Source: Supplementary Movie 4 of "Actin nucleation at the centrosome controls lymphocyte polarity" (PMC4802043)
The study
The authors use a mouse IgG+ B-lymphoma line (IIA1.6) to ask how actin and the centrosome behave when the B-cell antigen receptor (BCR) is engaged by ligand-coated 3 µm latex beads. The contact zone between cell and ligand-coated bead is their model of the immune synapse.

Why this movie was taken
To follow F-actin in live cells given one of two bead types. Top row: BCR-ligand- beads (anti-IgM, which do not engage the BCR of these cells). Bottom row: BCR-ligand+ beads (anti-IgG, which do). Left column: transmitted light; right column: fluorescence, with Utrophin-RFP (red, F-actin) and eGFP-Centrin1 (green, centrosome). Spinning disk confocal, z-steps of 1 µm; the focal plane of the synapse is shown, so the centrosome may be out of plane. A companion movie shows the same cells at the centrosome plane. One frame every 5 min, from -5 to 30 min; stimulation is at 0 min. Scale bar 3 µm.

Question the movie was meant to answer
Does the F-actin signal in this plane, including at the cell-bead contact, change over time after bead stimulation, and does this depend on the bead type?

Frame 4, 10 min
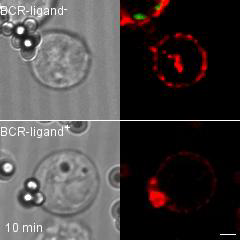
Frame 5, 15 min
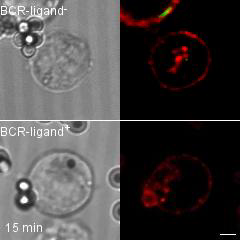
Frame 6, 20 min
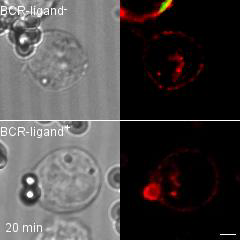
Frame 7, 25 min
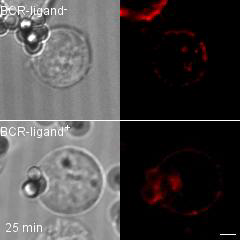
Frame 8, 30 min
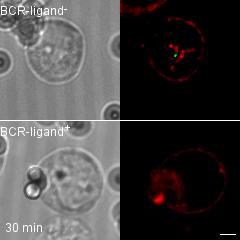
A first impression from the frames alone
Internal F-actin seems to rebuild behind the synapse after being depleted, so the centrosomal response may have two phases. Seen: at 10 min this plane has almost no internal F-actin. Mesh and puncta appear at 15 min, a row of clumps at 20 min, one compact bright body at 25 min and a mesh again at 30 min. The notes record that at 10 min the companion plane held only about one seventh of the 0 min pool around Centrin1, and that Centrin1 was near the later clumps. Inference: a pool that small would not easily supply the 25 min body, so actin may be newly assembled near the docked centrosome rather than simply carried along. Clearance could license docking, with local regrowth then anchoring the centrosome or holding vesicles. Filaments released from the cup, vesicle coats or a change of focus are alternatives.

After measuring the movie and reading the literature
Internal actin dip and return: regrowth not shown
In one stimulated B cell, actin inside the cell nearly disappears from view at 10 minutes and is back at 15 minutes, but an unstimulated cell shows a similar though smaller dip and return, so the movies do not show that the cell rebuilds actin at its centrosome.

The test this idea needs, total actin around the centrosome through the whole cell depth, cannot be run from these movies. Nor was actin assembly blocked after 10 min. What follows rests on one stimulated and one control cell, with two planes each.

The observation is real. Internal actin in the main plane falls to 3.6k at 10 min and returns to 18-21k from 15 to 30 min, as mesh, clumps and a compact body. I first put this down mainly to focal plane. A further test went against that: with both published planes added, the signal still rises 2.6-fold from 10 to 15 min, or 3.8-fold for bright pixels. The planes become nearly the same only at 25-30 min, so convergence explains the late similarity, not the first rise.

The two-phase centrosomal reading is nevertheless not supported. First, the control cell, whose beads do not engage the receptor, also dips in both planes at 25 min and rebounds 2.3-fold. Its main-plane step is smaller than in the stimulated cell (2.7 vs 5.4), but the largest companion steps match. Second, in the plane containing Centrin1, signal within about 2 um does not rise with the rebound; it goes from 30 to 22, and most bright signal at 15 min is a patch about 3 um away. Against this, the main plane at the same x,y rises from 24 to 52, and the companion signal near Centrin1 later rises to 42, still under half its 0 min value. Third, the pool at 10 min was small but not absent, and at 20-30 min it was only about 1.5 times larger in that plane.

My leading account, at about 50%, is a residual, moving pool sampled incompletely by single planes. Spread of actin from the contact, or actin on vesicles, remains plausible (25%): the main-plane contact pool falls as the mesh appears, although the companion contact pool rises. New assembly at the docked centrosome is about 10%. These causes are untested.

The source paper reports dispersed cytosolic patches at 30 min, shows the 20 min clumps in Fig. 4f, and draws patches near the polarized centrosome in Supplementary Fig. 4a. Its seven-cell live mean is flat from 10 to 20 min, with no later points plotted. Across 185 cells, centrosomes nearer the bead have less actin. These averages weigh against a general regrowth but cannot exclude it in one cell. The papers opened describe clearance in B cells and recovery at the killer T-cell synapse. What remains new is one unexplained dip and return.

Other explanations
1. Actin spread from the contact, or actin on vesicles (about 25%). For: contact pool in the main plane falls from 81.8k (5 min) and 62.3k (10) to 26.3k (15) as the mesh appears; mesh looks continuous with the contact. Against: contact is back at 43.0k at 20 min with no internal loss; the companion contact pool rises from 11.3k to 21.8k between 10 and 15 min. No vesicle marker.
2. New assembly at the docked centrosome (about 10%). For: both-plane rebound; main-plane signal at the Centrin1 x,y position rises from 24 to 52 between 10 and 15 min; companion signal near Centrin1 rises from 22 to 42 between 15 and 30 min. Against: companion signal near Centrin1 falls from 30 to 22 at the time of the rebound; late samples lie by the bright contact; Fig. 5g shows less centrosomal F-actin when the centrosome is nearer the bead (n=185 cells, Spearman r=0.55); Fig. 4f mean is flat from 10 to 20 min (n=7). No inhibitor was added after 10 min.
3. A poorer 10 min acquisition, bleaching or display (about 15%). For: far cortex in the main plane is lower at 10 min (24) than at 5 or 15 min (both 33); dividing companion inner signal by cortex gives 636 at 10 and 766 at 30 min. Against: intermediate normalised values are about 1400-1900, so a rebound at 15 min survives normalisation; bleaching cannot create signal.

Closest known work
Nearest: PMC4802043 (source, opened). Same: late cytosolic actin patches and reduced centrosomal actin. Different: no dip-and-return described. What is left as new is one single-cell dip and return, of unproven cause.
PMC6401660 and PMC8155528 (opened, passages): proteasome-linked clearance of B-cell centrosomal actin; no regrowth seen in passages read.
PMC8873515 (review, opened, passages): centrosomal actin cycles of assembly and disassembly, with net clearance before polarization; actin recovery cited for the lytic synapse.
PMC7890359 (review, opened, passages): cites depletion then recovery of cortical actin in killer T cells; different place and cell.
PMC5559056 and PMC7480611: could not be opened.
PMC4448150, PMC6917489: search abstracts only.

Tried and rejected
Withdrawn from my first version: that the rebuild is mainly a focal-plane artefact (both planes rebound) and that the control swing is the same size (it is smaller in the main plane).
Rejected: companion as a replicate (same cell); transmitted-light bead focus score (uninformative); Movie 2 disc measure around the green spot (DMSO 22.5k-88.6k with no beads, but a shifting green mask and high cytosolic red, so not used). Scale bars are 16 and 22 px in movies at the same magnification; um values use 16 px and are approximate. Five searches found no report of centrosomal regrowth; not an exhaustive negative.

